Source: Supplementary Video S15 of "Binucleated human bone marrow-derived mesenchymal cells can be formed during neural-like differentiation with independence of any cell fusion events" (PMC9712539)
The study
The authors culture mesenchymal stromal cells from the bone marrow of healthy human donors, place them in a neural induction medium (retinoic acid, dibutyryl cAMP, BDNF, GDNF and IGF-1), and use live imaging to follow what the cells and their nuclei do.

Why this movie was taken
It belongs to a set that follows labelled nuclei in individual cells while cell form is tracked; this one concerns a cell with a single nucleus. Cells were transfected with histone H2B-GFP (green, marks chromatin and so the nucleus); only some cells carry the label. The grey image appears to be phase contrast and shows all cells. There is one merged panel; a white arrow in the first frame points to a green nucleus. The dish had a grid, which probably accounts for the straight bright lines. Widefield microscope, one image every 30 min, within the first 71 h after induction medium was added. No clock or scale bar is seen in the frames provided; the exact time span of this clip is not stated, and frames are repeated in the file.

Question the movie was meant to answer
Does the shape of the nucleus change over time in a single-nucleus cell in this medium, and how does it relate to the shape of the cell?

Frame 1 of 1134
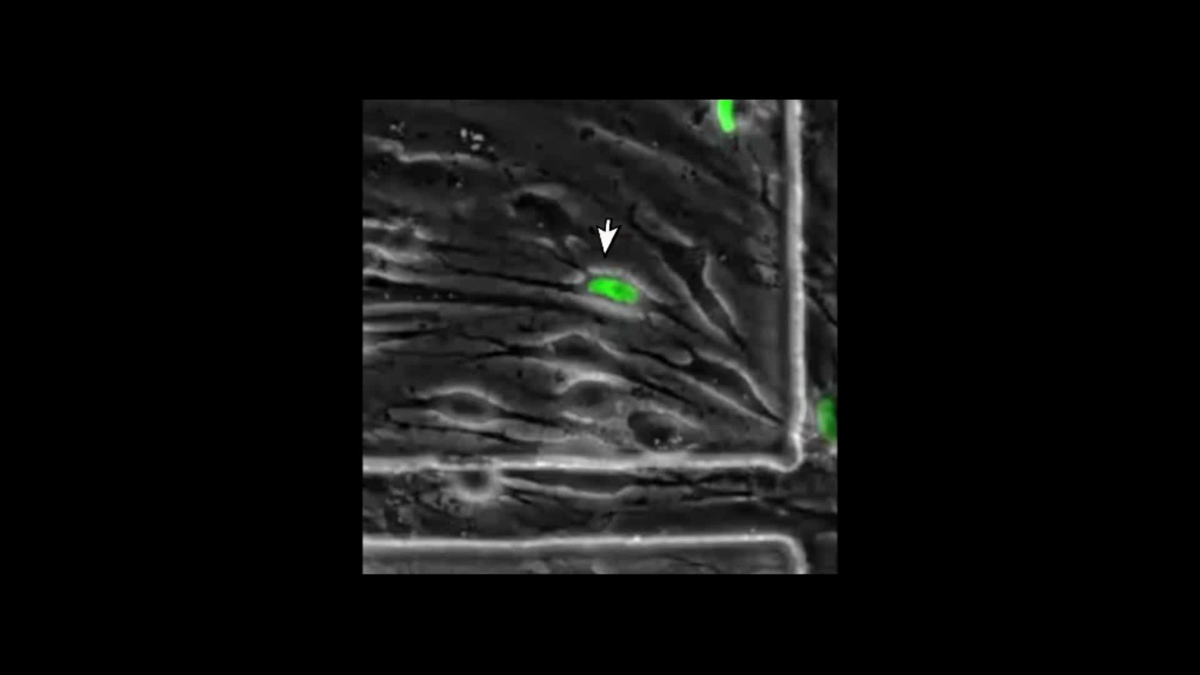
Human bone marrow stromal cells are adherent, fibroblast-like cells that hold their shape through a balance of actomyosin tension, adhesion to the dish and microtubule support. In cells of this type, the cytoskeleton grips the nucleus through LINC complexes in the nuclear envelope, while lamins and chromatin resist deformation, so a stretched cell usually flattens and elongates its nucleus along its own axis. The induction medium may disturb that balance: dibutyryl cAMP activates PKA, which in many cells lowers RhoA-driven contractility, and retinoic acid alters transcription. The movie tests whether the nucleus is then reshaped, and whether it follows the cell's form.

At this point the population still looks largely stromal, with crowded spindle-shaped cells lying roughly parallel and tapering into long, thin ends. The arrowed cell carries one H2B-GFP nucleus, a smooth oval about two and a half times as long as wide, lying along the cell's axis, as expected if cell tension is shaping it. Darker patches within its chromatin are probably nucleoli, and nothing suggests condensed mitotic chromosomes or fragmentation. Bright phase halos along the cell body suggest it is somewhat thick around the nucleus. Two other labelled nuclei are cut off by the field's edge: one is narrower and curved, so nuclear shape already varies between cells, and a broader, dimmer one lies beyond the grid corner. Unlabelled neighbours have nuclei too; they simply lack the reporter.

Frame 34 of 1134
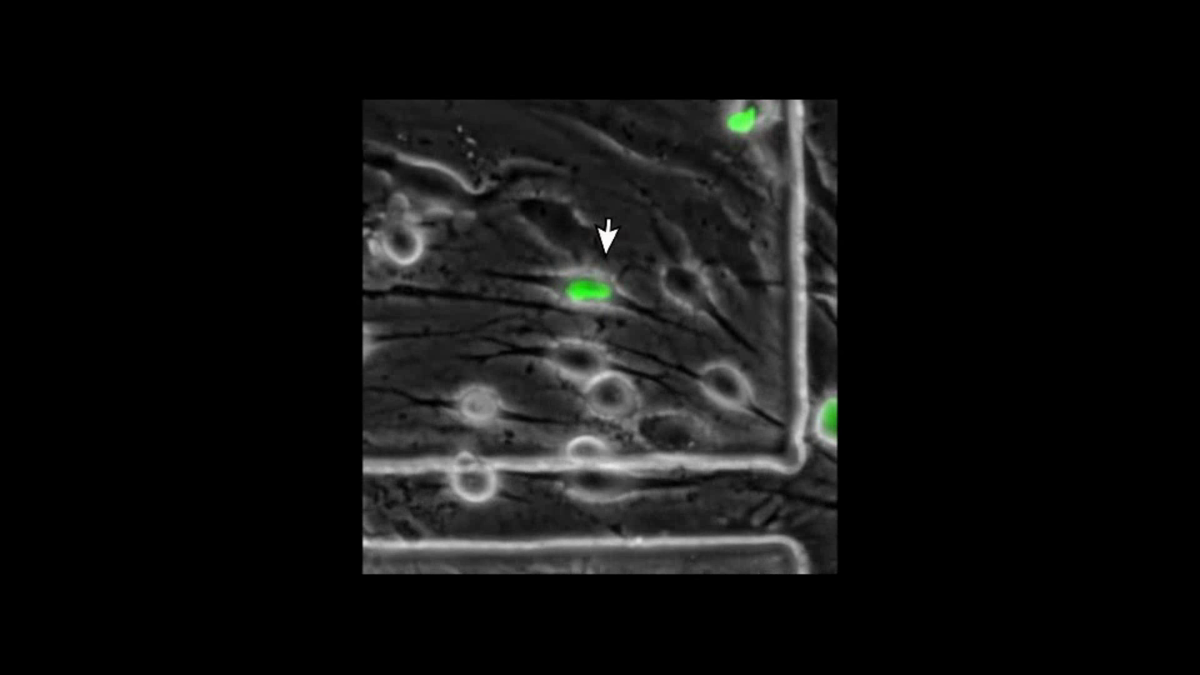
The population is losing its spread, stromal form: cell bodies retract and round up around their nuclei, while thin processes stay stretched along the old cell axis. Several neighbours that were flat spindles now have compact bodies with bright phase halos, as expected of thicker cells. Their processes therefore look like remnants of retraction rather than new neurites. PKA activity weakening stress fibres and adhesions could produce this, although stress or detachment could too. So many cells rounding while keeping their tails argues against mitosis as the general cause.

The arrowed cell narrows too. Its nucleus shifts along the cell, turns slightly to follow its axis and shortens a little, but remains a smooth, elongated oval, so it has probably lost little of its directional tension. The labelled nucleus near the field's edge changes more: its curved rod shortens and thickens, then becomes compact and pointed as its cell draws in. Nuclear reshaping thus accompanies cell retraction, but differs in degree between cells. Neither nucleus divides or fragments.

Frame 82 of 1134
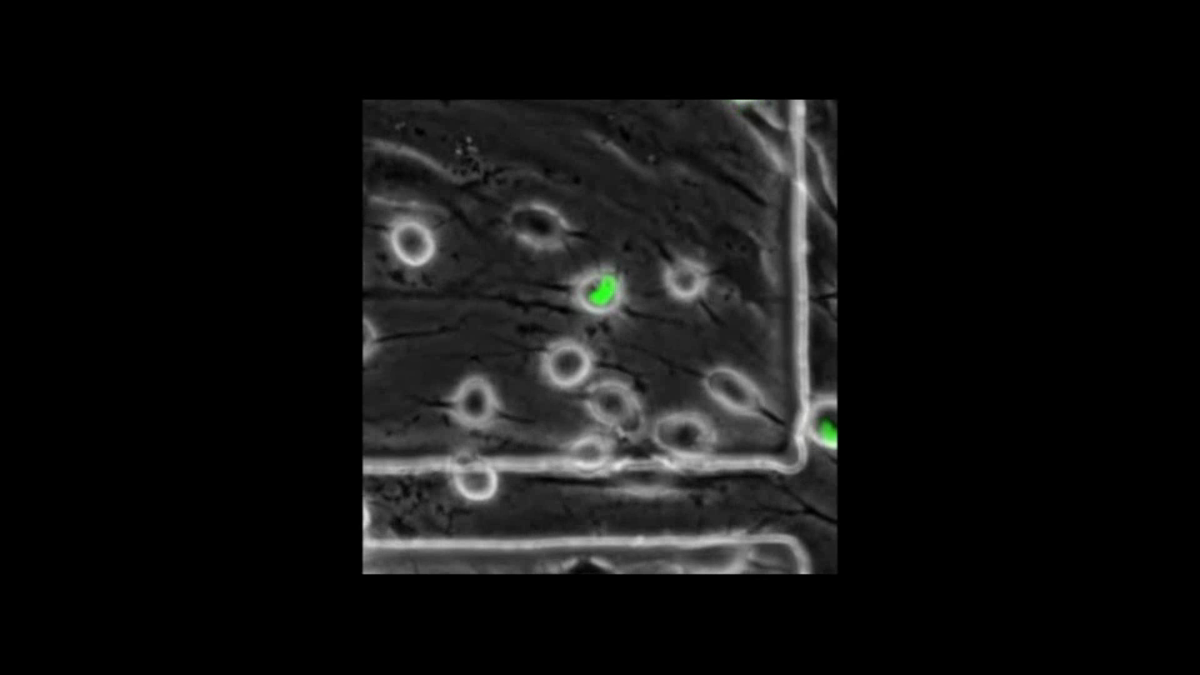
The arrowed cell now finishes its retraction, and its nucleus stops following the old cell axis. As the spindle body shortens into a compact, haloed sphere, the nucleus first tilts gradually and moves to one side. It then shortens and, near the end, bends into a bean shape hugging the cell margin, with its hollow facing the cytoplasm. Losing opposed pulling forces would let the nucleus turn. The indentation is probably local: cytoplasm gathered beside it, perhaps around the centrosome and Golgi, could press it against the cortex. A softened lamina could help, but H2B cannot show that. The nucleus stays in one piece, without condensed chromosomes, so neither mitosis nor fragmentation explains the change.

Neighbours round up too, including the flat cell beside it, and their trailing processes thin and fade, supporting the view that these are retraction remnants. The labelled nucleus beyond the grid corner also becomes off-centre, although the field edge cuts off its cell.

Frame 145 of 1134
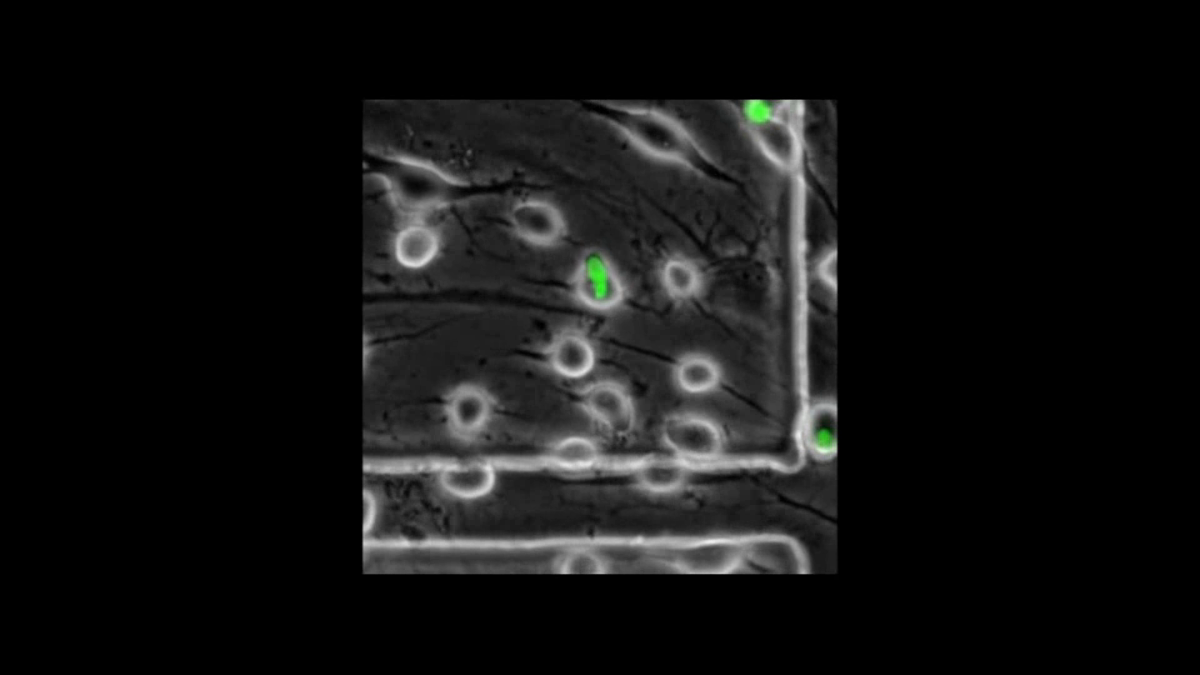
The arrowed cell has finished rounding, yet its nucleus keeps remodelling, so nuclear shape is no longer a simple copy of cell shape. The bean first lengthens and partly uncurls, turning across the old cell axis marked by the remaining processes. A shallow waist then forms, leaving a broad lobe at the cell margin and a narrower one inside. The lobes stay joined and uncondensed, so this is neither mitosis nor completed nuclear splitting. With end-to-end cell tension lost, forces inside the cell, perhaps from microtubules around the centrosome or from cortical actin, probably squeeze the nucleus. Tilting of a bent nucleus could exaggerate the lengthening in this flat projection. The cell body now bulges toward the broad lobe, suggesting that the nucleus or its surrounding cytoplasm pushes the cortex outward.

Rounding is not synchronous: an oval neighbour quickly becomes compact, while flatter cells farther away only now narrow into thick spindles. The labelled nucleus by the grid corner becomes small and round, so rounded cells do not share one nuclear outcome.

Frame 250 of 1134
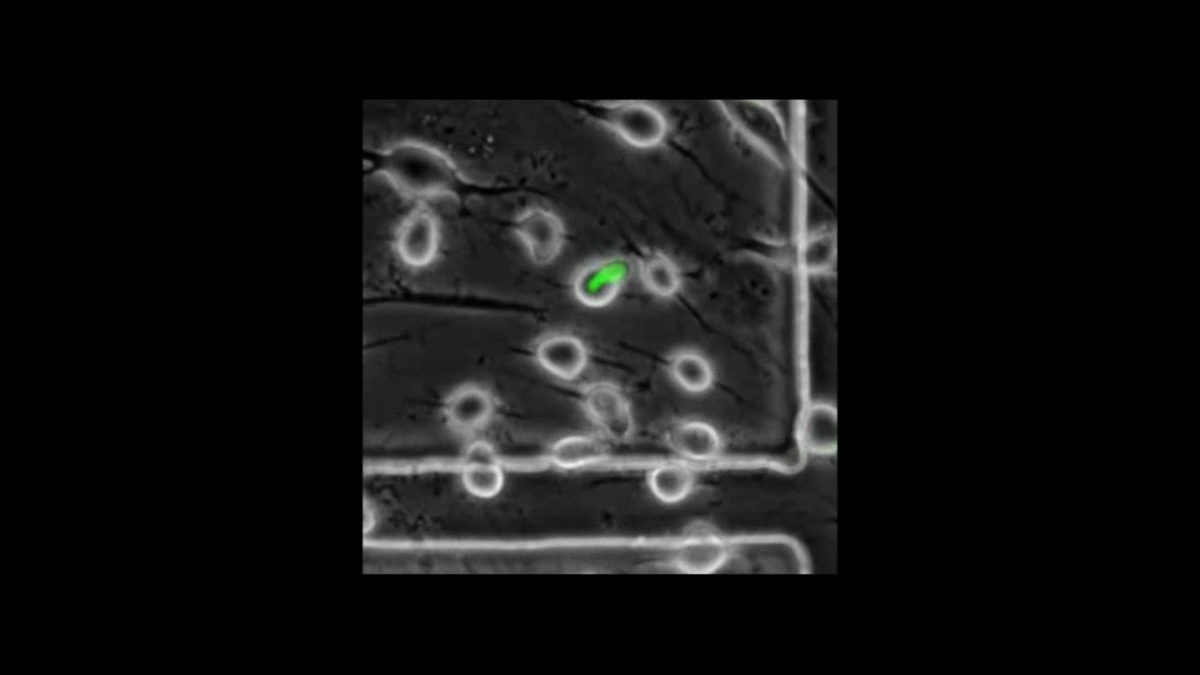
The arrowed cell's nucleus and cell shape are coupled again, but differently: the nucleus now appears to sit inside the cell's protrusion rather than being stretched by a spindle. For most of the interval the two-lobed nucleus stays across the old axis while its waist and inner lobe bend back and forth, so forces inside the cell still act on it. Then, quite abruptly, the nucleus and the bulge around its broad lobe swing toward the neighbouring round cell. The rounded base stays in place, which argues against whole-cell drift. Cortical contraction or microtubule motors could turn the nucleus, which then pushes the cortex out; equally, a new protrusion could draw it in. The order is not resolved. Its chromatin remains continuous and uncondensed.

Rounded neighbours repeatedly change outline, suggesting active cortices, while a spindle cell belatedly becomes pear-shaped. Beyond the grid corner, H2B signal appears at different margins of the cut-off cell, then nearly vanishes; nuclear movement out of view is possible, so I would not infer nuclear loss.

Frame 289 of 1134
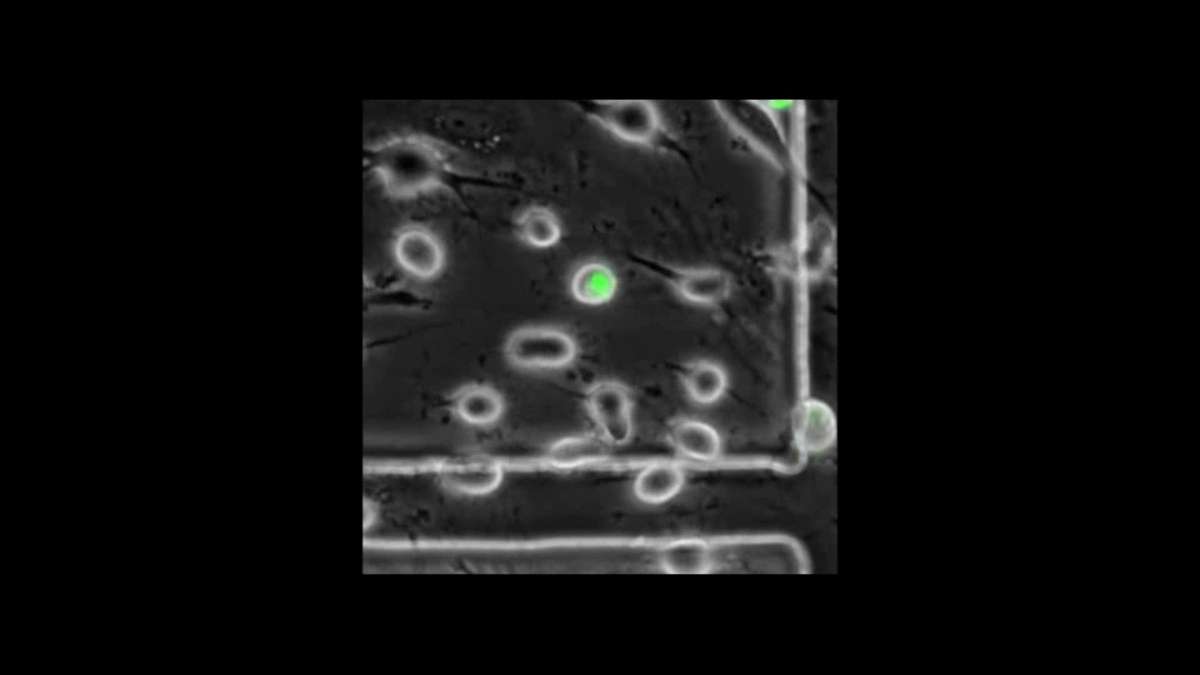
The arrowed cell loses its nuclear protrusion, and nucleus and cell become round together. At first the long nucleus and its bulge only swing: they steepen, tip back, and come to lie close to the old spindle axis. Then, over a short interval, the bulge is drawn in and the nucleus turns into a compact disc, first at the margin and then nearer the centre of a smooth sphere. Release of the force holding the nucleus in the protrusion, with cortical tension rounding the cell, probably allows this. However, a rod tipping upright would also look round from above, so true nuclear rounding is not proven. The chromatin shows no sign of division.

Rounded neighbours are still mobile: one crawls away, leaving a long process behind it, while another stretches into a smooth rod. Its unlabelled chromatin cannot show whether it is dividing. In the grid-corner cell, H2B reappears, briefly fills a marginal bulge, then dims inside, which argues against nuclear loss.

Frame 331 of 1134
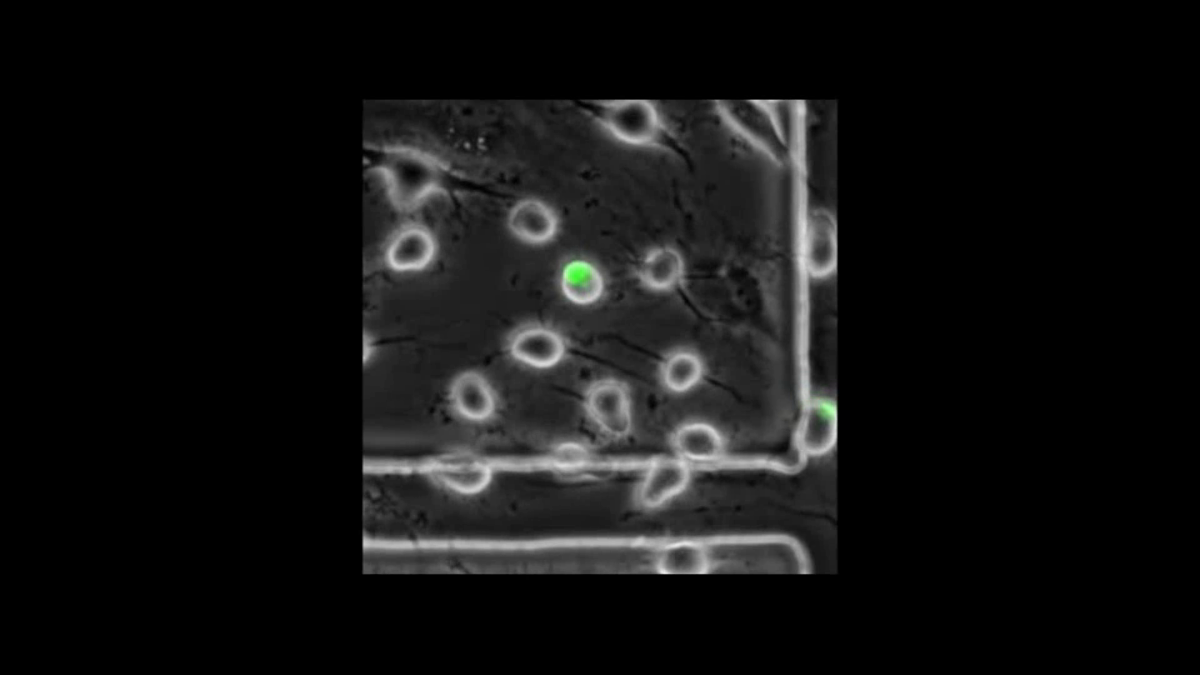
The arrowed cell's nucleus cycles back through its protruding form, so its rounding was reversible rather than an endpoint. The compact nucleus reappears as an oval at the opposite margin, lengthens into a club with a broad lobe in a bulge and a thin tail inside the cell, then swings part of the way round the cell. By the end, bulge and tail are gone and the nucleus is compact again, still uncondensed and in one piece. Recurring cortical contraction or microtubule-motor forces could drive this; tilting still exaggerates or hides some of the shape change. In the grid-corner cell, the nucleus likewise visits several margins, so this mobility is shared.

The rod-shaped neighbour shortens into a single oval cell without producing daughters, making division unlikely. In it and another round neighbour, long, thin processes that had become short and faint show clearly again at the end. They lie along the lines of the processes these cells kept after retracting and reach no farther, so renewed extension along old tracks, or old fibres becoming easier to see, fits better than new neurites.

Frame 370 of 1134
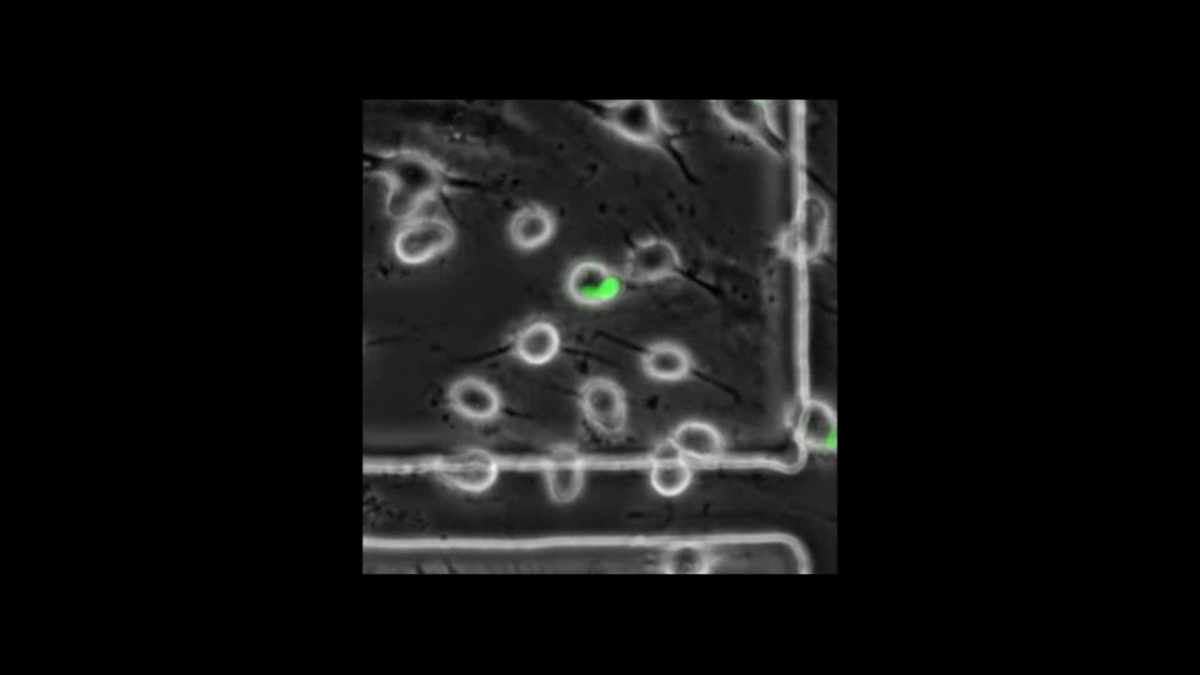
The arrowed cell moves its nucleus around its margin before reshaping it, so nuclear travel and elongation are partly separable. The nucleus first spreads briefly into a crescent along the cortex, then gathers into a compact mass and shifts to the opposite side, while the cell stays nearly round. Then, abruptly, it becomes a waisted rod reaching into a pointed bulge. The bulge next swings toward the neighbouring cell, with a broad lobe inside it and a narrow tail curving along the cortex. This repeats the club form, supporting a recurrent, reversible process, perhaps driven by microtubule motors or cortical flow. Nucleus and bulge change together, so which drives the other remains unresolved. The chromatin stays continuous.

The neighbour flattens and its halo weakens, suggesting partial respreading, so rounding may be reversible there too. Another round cell elongates and pinches into a peanut beside a flatter cell, but has not separated into two. In the grid-corner cell, the H2B-labelled nucleus again moves between margins.

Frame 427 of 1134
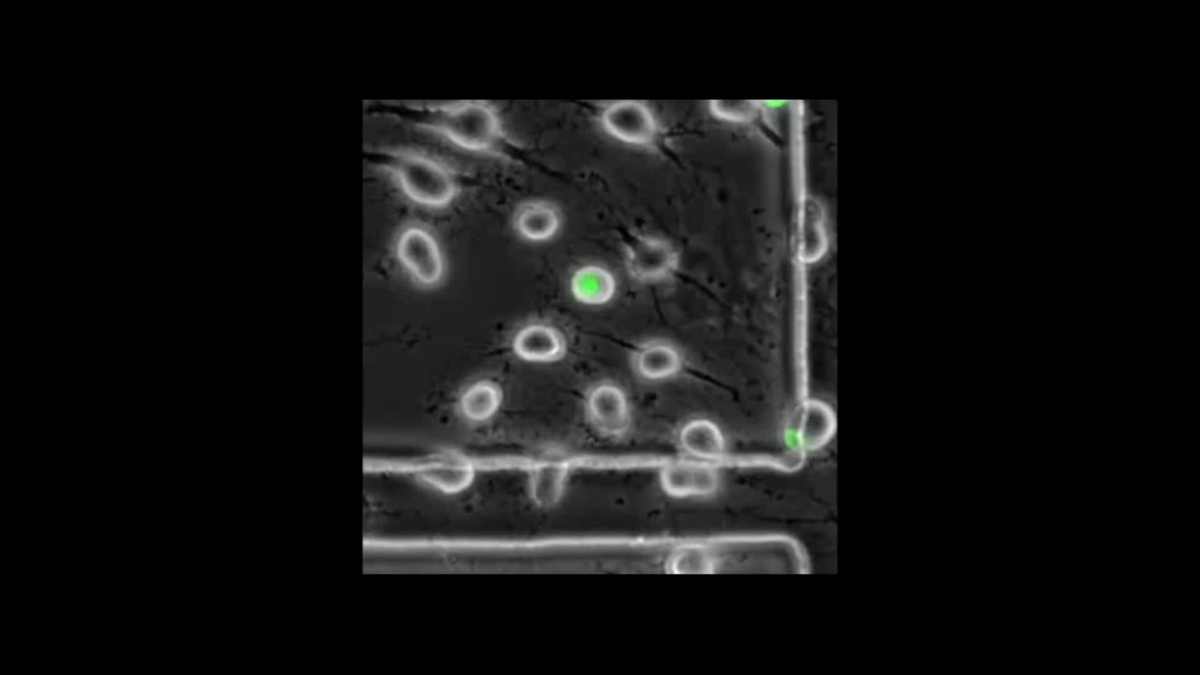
The arrowed cell carries its nucleus roughly half a turn around its margin, all in one direction, before cell and nucleus round up together. The broad lobe leads and the thin tail trails as the bulge swings and flattens. The nucleus then curves into a crescent under the cortex, compacts on the opposite side, briefly fills a new bulge and ends as a central disc. This order suggests directed transport, perhaps microtubule motors pulling the leading lobe or cortical actin flow dragging the nucleus. The crescent within a nearly round cell shows that the nucleus can bend without a protrusion. The final disc could still be a rod seen end-on, and the chromatin shows no division.

The nucleus of the grid-corner cell crosses to the opposite margin and then stays near a side bulge, so its movement can pause. The peanut-shaped cell turns but remains single, which weakens division as an explanation. Flatter cells above it round up late, while the arrowed cell's neighbour develops a ragged edge with short processes.

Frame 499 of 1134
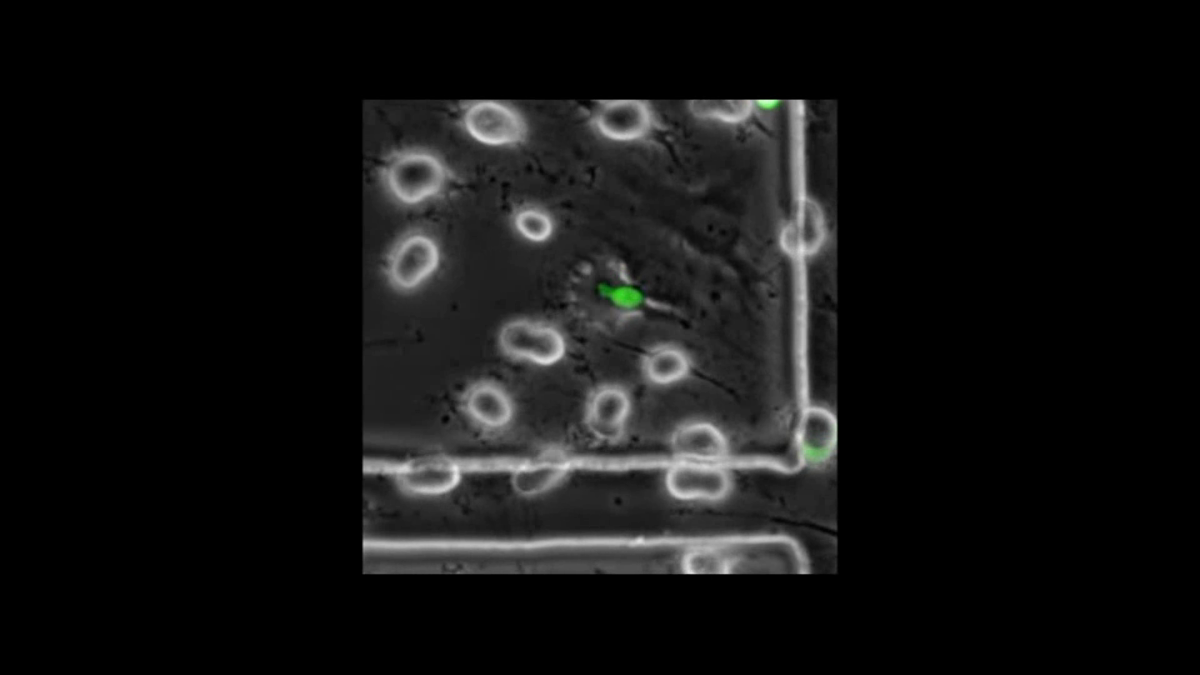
The arrowed cell leaves its rounded state and begins to respread, while its nucleus remains lobed. It first stays a sphere with a compact nucleus. The nucleus then quickly becomes a club again, its broad lobe at the margin and its tail inside. The cell body flattens more slowly: its phase halo breaks up, its edge becomes ragged, and a thin process extends beyond the broad lobe. Renewed adhesion and actin-driven edge extension probably power this. The tail shortens late, but the waist persists, so the lobed form does not require a rounded cell; spreading may reverse it more slowly. The smooth, uncondensed chromatin gives no sign of death.

The neighbour flattens first, so its ragged edge was probably the start of respreading. It thins until its outline is hard to follow. Most other cells stay rounded, one lengthening into a waisted, still single body, so respreading is not synchronous. The grid-corner nucleus crosses its cell again.

